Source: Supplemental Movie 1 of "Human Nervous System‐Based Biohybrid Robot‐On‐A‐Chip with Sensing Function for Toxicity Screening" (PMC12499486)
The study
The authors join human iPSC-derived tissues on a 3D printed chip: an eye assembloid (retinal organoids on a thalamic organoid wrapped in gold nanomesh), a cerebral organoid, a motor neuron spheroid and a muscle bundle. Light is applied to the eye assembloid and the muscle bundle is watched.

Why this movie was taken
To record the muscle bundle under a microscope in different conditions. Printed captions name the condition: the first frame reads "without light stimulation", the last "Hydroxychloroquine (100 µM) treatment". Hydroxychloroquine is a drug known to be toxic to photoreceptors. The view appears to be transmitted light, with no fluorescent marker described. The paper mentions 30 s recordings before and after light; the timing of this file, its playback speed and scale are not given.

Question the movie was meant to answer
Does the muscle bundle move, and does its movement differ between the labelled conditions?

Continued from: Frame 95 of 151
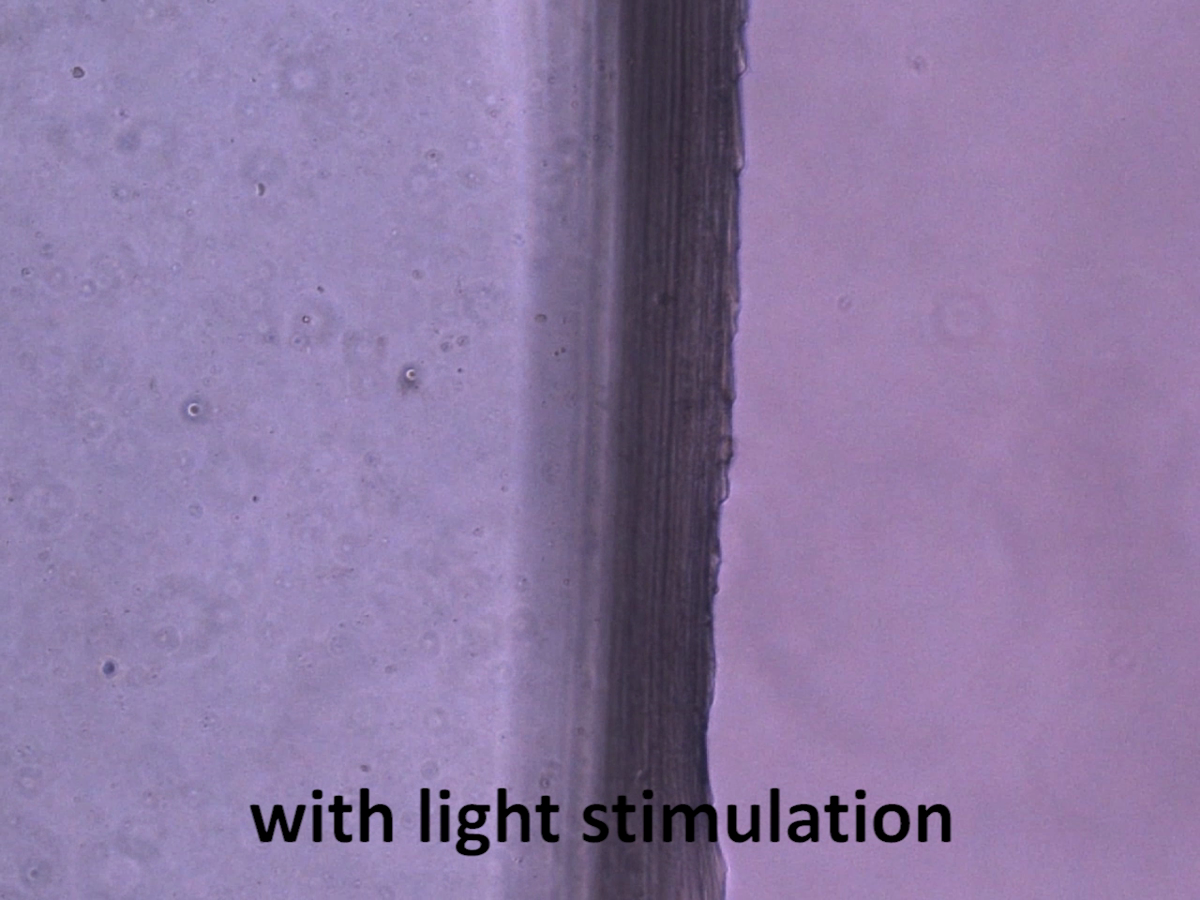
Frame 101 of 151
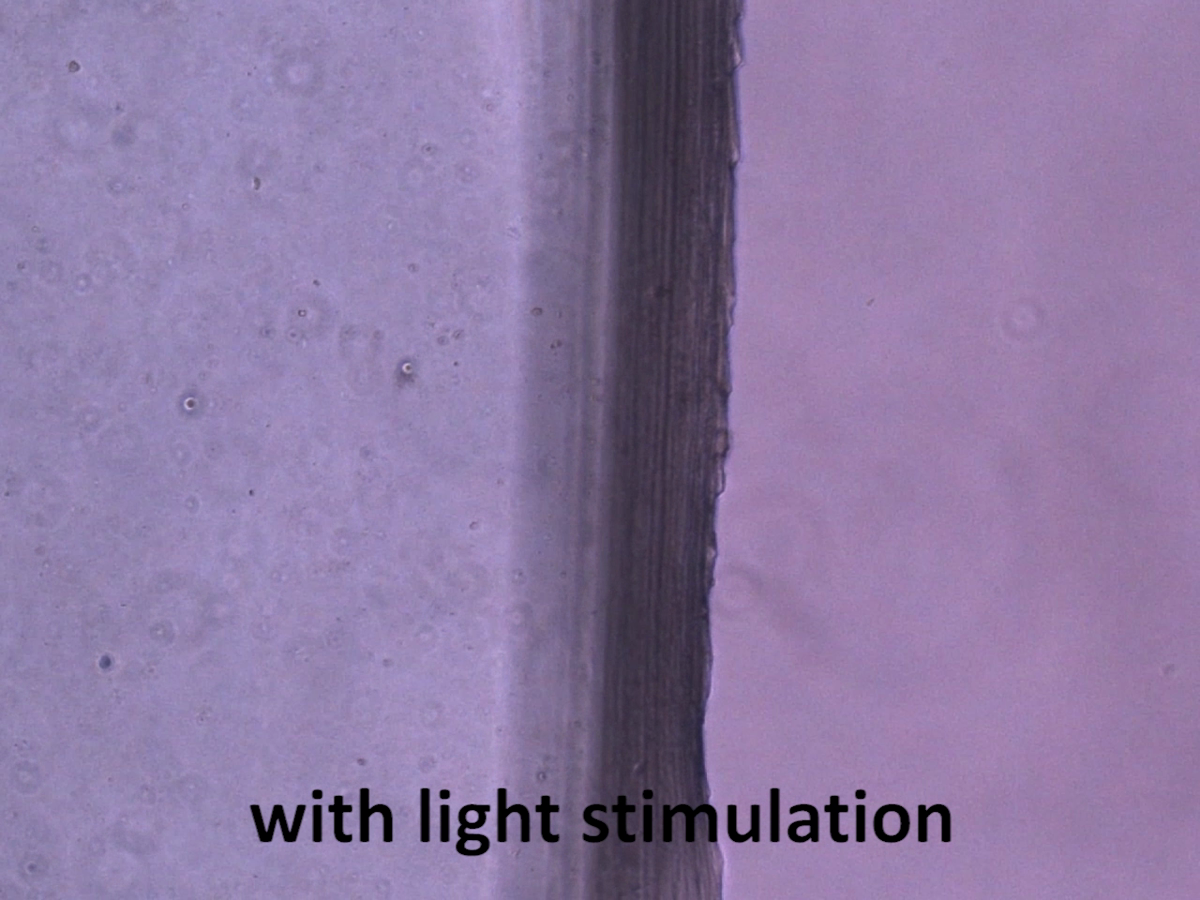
The muscle cord and the specks beside it shift together again, abruptly, at the end of this interval after holding still. The movement repeats the direction of the earlier ones, mainly along the fibre axis and slightly away from the free margin, and its size falls within their range. The bumps and striations travel as one unit, without local shortening or bulging.

Smaller particles floating beyond the free margin are held back at the same moment, most falling short of their usual advance, so part of the movement extends into the medium. That keeps a jolt to the chip or view possible, although a moving cord and support could drag fluid too. A plausible reading is that a brief burst of motor neuron input, or spontaneous muscle excitation, triggers calcium release and shortening elsewhere along the cord, dragging this stretch and a compliant support carrying the specks. The repeated direction and return of the earlier shifts favour a recurring source over chance knocks. This time the cord has not yet been seen to relax, and its timing relative to light is unmarked, so a light-driven twitch remains possible but unproven.

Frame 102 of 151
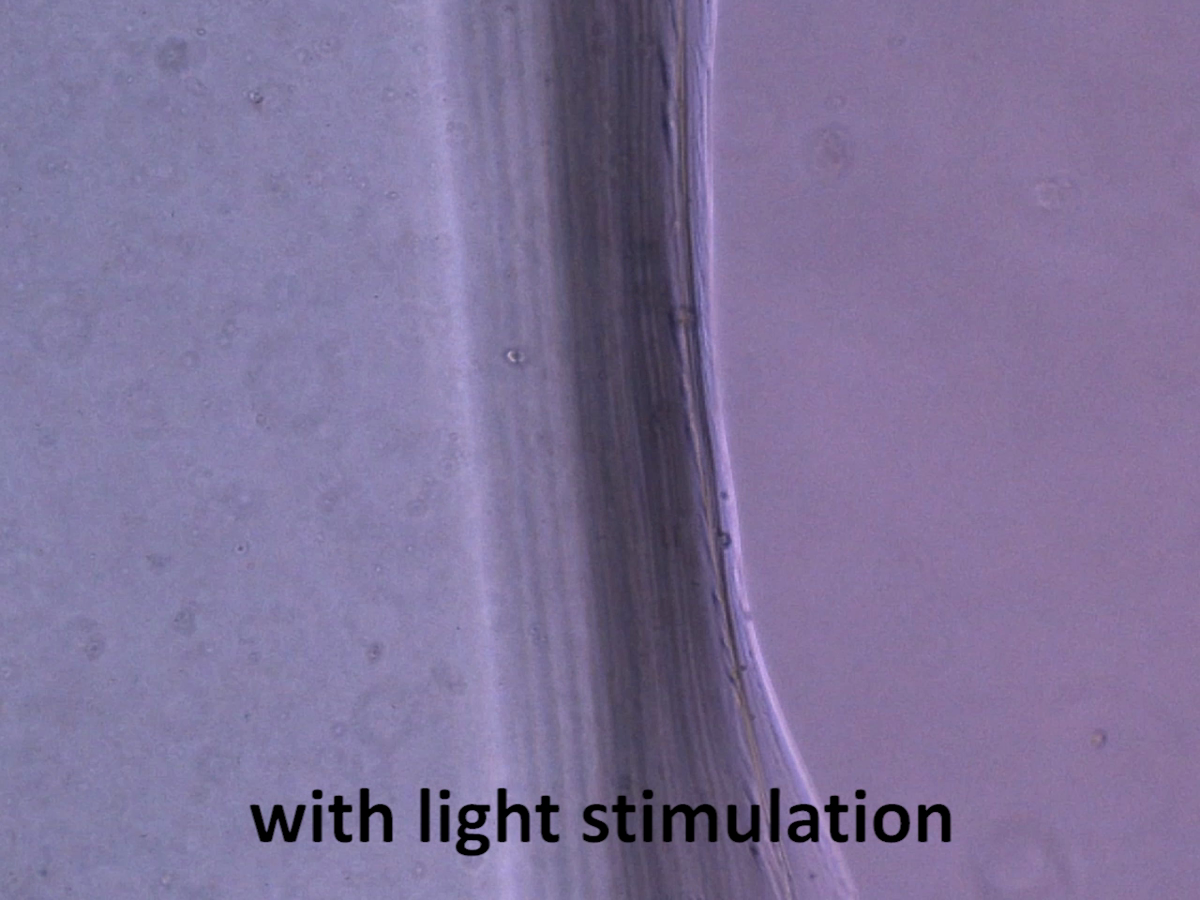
The movie cuts here to a different bundle or another stretch, so the muscle's new curve is not a contraction. The cut also ends the previous stretch before it could return from its last shift, so that one cannot be shown to have relaxed. The caption still reads "with light stimulation", but it may lag behind the cut, so neither drug exposure nor continued light is certain yet.

This muscle has a smooth, concave free margin, with taut strands along it and striations that fan slightly as the cord broadens toward one end. In other anchored muscle gels, cells pull the matrix inward and leave the free edges curved between the anchors, so the broadening probably marks an approach to an anchor. The smooth surface, unlike the previous bumpy one, resembles the unlit bundle and is no evidence of health or toxicity. The edge strands and attached specks now give a rest position for judging later movement.

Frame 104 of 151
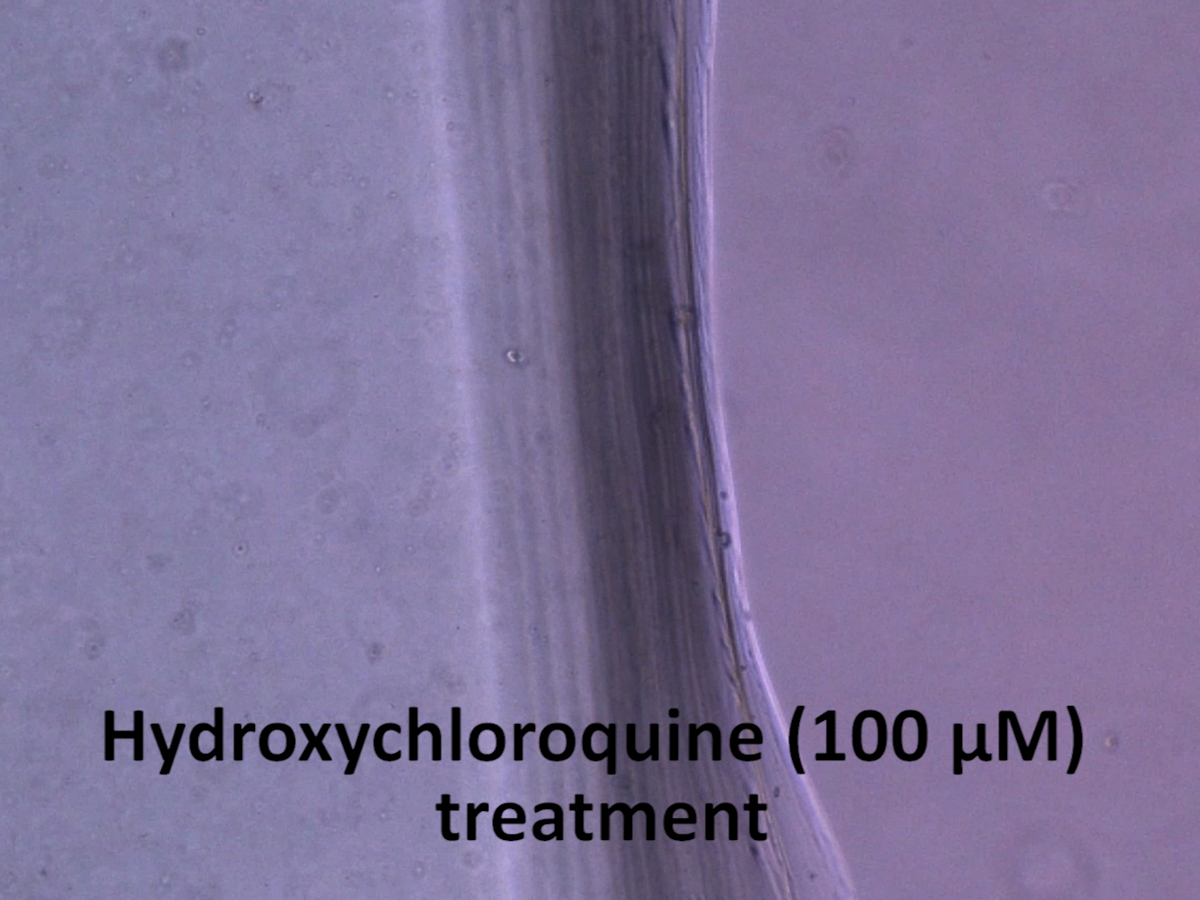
The muscle now belongs to the hydroxychloroquine condition and is at rest: the caption changes while the cord stays the same, so the "with light stimulation" label on this stretch at the cut was probably a lagging caption. The edge strands, striations and attached specks hold their places, with no shortening or sideways pull, while particles beyond the free margin still drift slowly away.

In other cells, hydroxychloroquine collects in acidic lysosomes and alters their function and autophagy (PMC7884308). How it harms the retina is poorly understood; impaired autophagy and failed clearance of photoreceptor outer segments have been suggested (PMC10288184). Photoreceptors could therefore stop signalling before motor neurons are reached. The drug can also injure muscle and block a potassium channel, although in patients the myopathy follows long exposure (PMC7884308), so stillness would not locate the damage. The interval is too short to show lost contraction, and the caption gives neither exposure time nor whether light is on. The intact margin and striations show no gross breakdown, but say little about excitability.

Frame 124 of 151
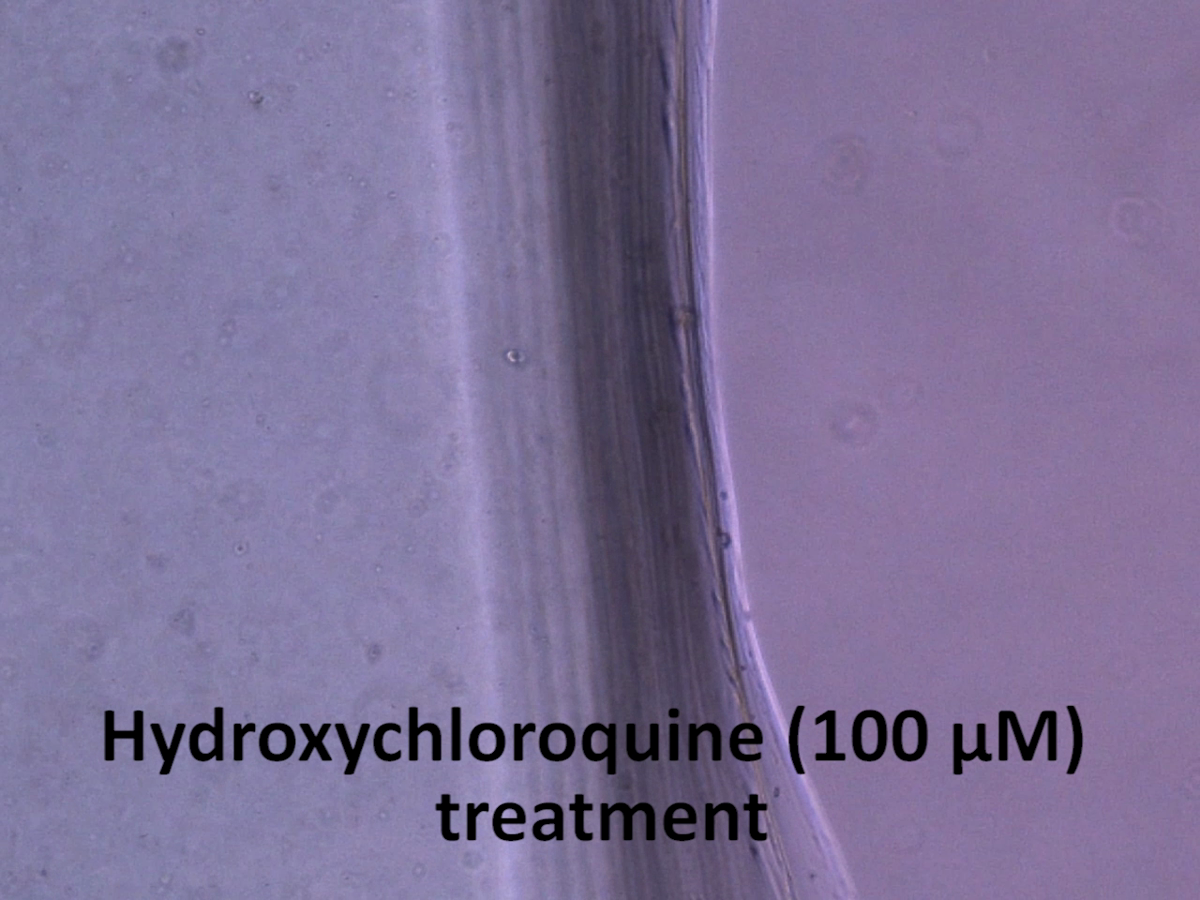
The muscle stays mechanically quiet under hydroxychloroquine: its edge strands, striations and the specks on and beside the cord hold their places, with none of the brief, reversing axial shifts seen repeatedly in the light-stimulated clip. This quiet already outlasts the longest pause between those shifts, so chance timing is a less likely explanation. If that drive did come through the circuit, its absence would fit photoreceptors or later neurons failing to recruit motor neurons, or muscle that no longer responds. If the shifts were jolts instead, their absence would say nothing about the drug.

The medium keeps moving while the muscle does not. One out-of-focus particle drifts toward the cord on its soft-edged flank, and another emerges at the free margin and moves away in the same direction, so slow flow probably passes over or under the tissue. The muscle keeps its curve, which suggests that passive tension in the fibres and matrix persists; that tension does not require excitable cells, and it does not show whether the drug spared them.

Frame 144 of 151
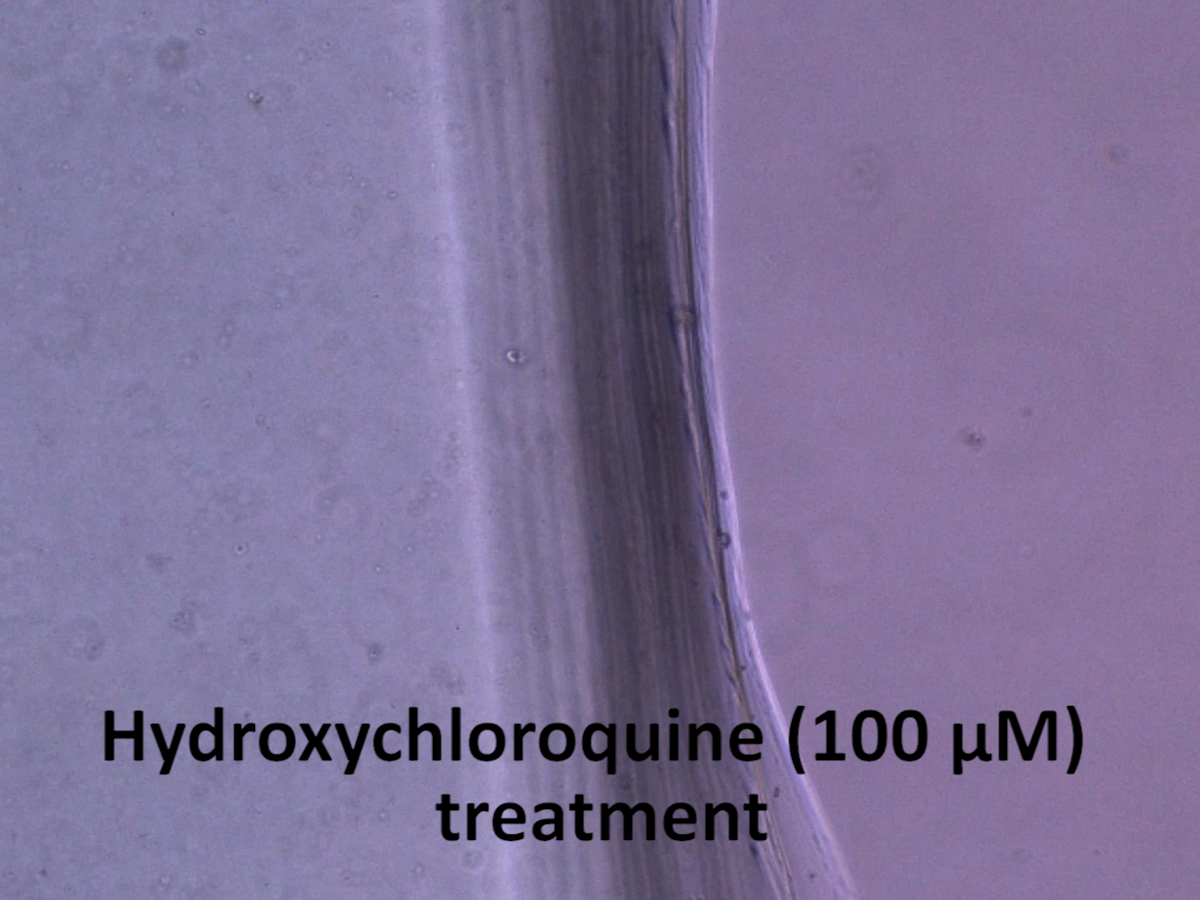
The muscle remains at rest under hydroxychloroquine: its edge strands, striations and attached specks keep their places, and the particles beyond the free margin drift away without a visible reversal. The quiet now lasts more than twice the longest pause between the shifts under light, and nearly as long as that whole clip, which held seven. Chance timing therefore explains it poorly, though this is another bundle or stretch and could differ in innervation or in distance from an anchor.

The treated muscle thus behaves like the unlit one, which also showed no repeated, reversing axial shifts. If those shifts were light-driven, a plausible reading is that drug-injured photoreceptors no longer pass enough signal down the chain for motor neurons to bring fibres to threshold. Failure in the intervening neurons, at the nerve–muscle contacts or in the fibres would look the same. Stimulating the muscle directly would separate these: a contraction would show that its fibres still work and point to a fault upstream.

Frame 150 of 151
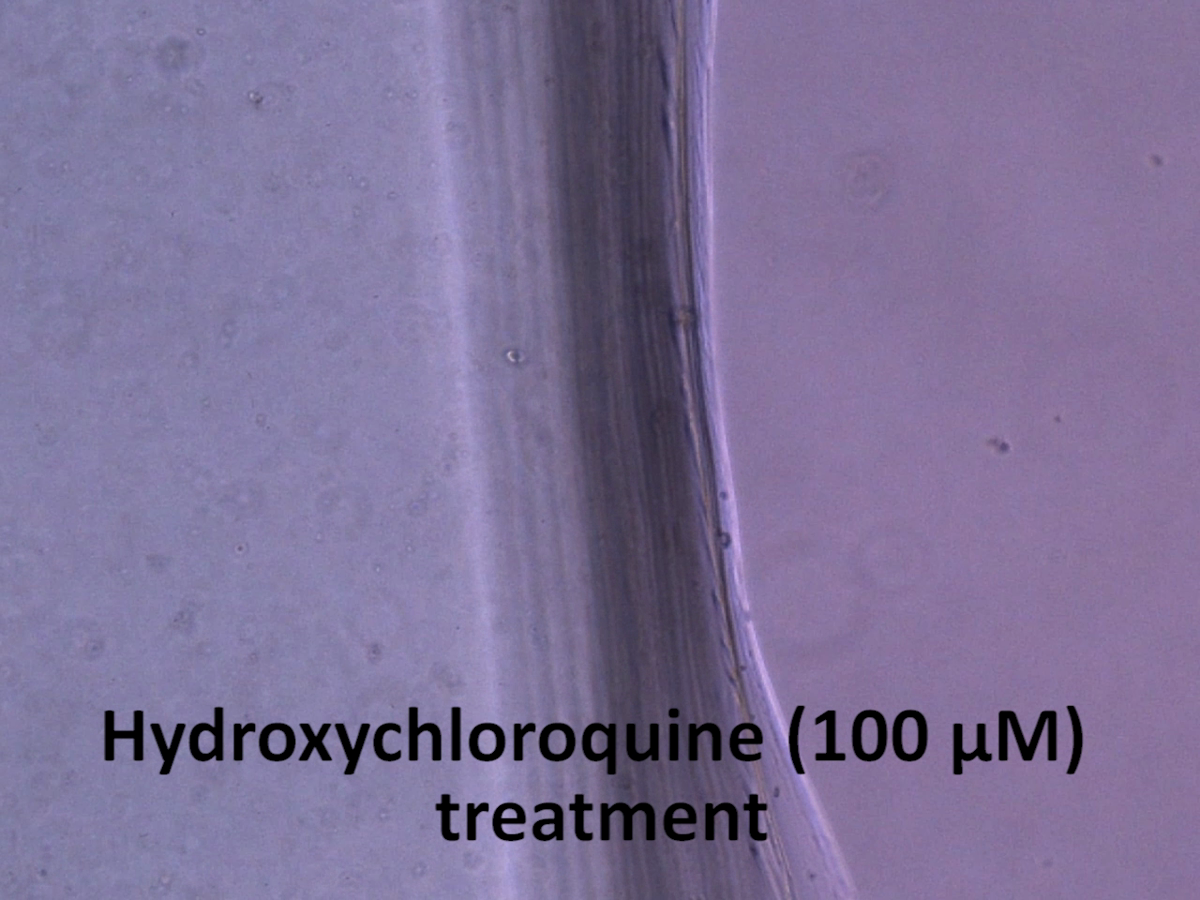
The muscle stays at rest under hydroxychloroquine to the end of the filmed sequence. The edge strands, the striations and the specks on the cord hold their places through this closely sampled stretch, while nearby particles continue their drift away from the margin. A slow or sustained contraction is therefore unlikely here, and the cord's unchanged curve shows no passive slackening.

Across the three conditions, only the light-stimulated muscle made repeated, reversing shifts: seven, all in one direction along the fibres, the last cut off before any return. The unlit bundle made only isolated steps that did not return along its axis and were shared by the medium. That pattern fits a circuit in which light recruits motor neurons and the drug interrupts the drive, probably at the photoreceptors if its known toxicity dominates. The cause is still unproven, because each condition shows a different bundle or stretch, light timing is unmarked, and specks beside the lit cord moved with it as one rigid piece, as a disturbed chip would. Recording one bundle before and after treatment, with light onset marked and untreated controls, would test whether the drug removes a real response.

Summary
The muscle bundle is the output of a chain: retinal photoreceptors should detect light, thalamic and cerebral neurons relay the signal, and motor neurons release acetylcholine, making muscle fibres shorten. Only the muscle is visible, as a compacted cord with lengthwise striations that suggest aligned fibres and matrix.

Without light (frames 1 to about 51), the cord stays at rest apart from two abrupt steps (frames 18 and 37) whose axial displacement remains, shared by nearby specks and floating particles and so probably a shift of the whole view. After a cut to a different bundle or stretch (frame 52), the light-stimulated muscle makes seven brief shifts, all in one direction, mainly along its axis: four fairly evenly spaced (frames 56, 61, 66 and 70), two after a pause (86 and 90) and one cut off before any return (101). Each is about 3–7% of the dense cord's width. Specks beside the cord move with it as one rigid piece, so muscle pulling on a movable support and repeated jolts to the chip both remain possible. Another stretch appears at frame 102, captioned hydroxychloroquine by frame 104, and stays at rest through frame 150 with its curve intact.

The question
The movie answers this partly. The muscle moves repeatedly under light and shows no such movement without light (frames 1–51) or under hydroxychloroquine (104–150), though these stretches are about as long as the lit one. Movement therefore differs between conditions in the direction expected if light drives contraction and the drug blocks it. The shifts are not proven to be contraction: no local shortening can be measured, nearby specks move too, and floating particles hitch at the same moments. Different stretches and unmarked light timing prevent a firm comparison. In the paper's companion movie, a tissue edge jitters both without and with light, so movement alone need not mean a light response. The movie cannot show which tissue the drug affected.

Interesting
1. The lit muscle and the specks beside it shift and turn very slightly together, then spring back (frames 56–92). The cord may pull a compliant support, so motion at one site could misstate force. Confidence is low, since floating particles hitch too, as they would if the chip were jolted. Tracking a rigid chip landmark while pacing the muscle directly would test this.

2. The treated cord keeps its concave margin and taut edge strands (frames 104–150). Passive tension in cells and matrix may persist without twitching. The stable shape is clear, but its cause is uncertain. Cutting the cord and measuring recoil, with and without myosin inhibition, would separate cell tension from matrix tension.

3. The shifts under light vary about twofold in size and come in clusters (frames 56–70, 86–90). Variable motor neuron recruitment could explain both, but so could sparse sampling of a fast movement. The variation is clear; its cause is a guess. Faster filming with marked light pulses, and blocking acetylcholine receptors, would test whether each shift is a nerve-driven twitch.

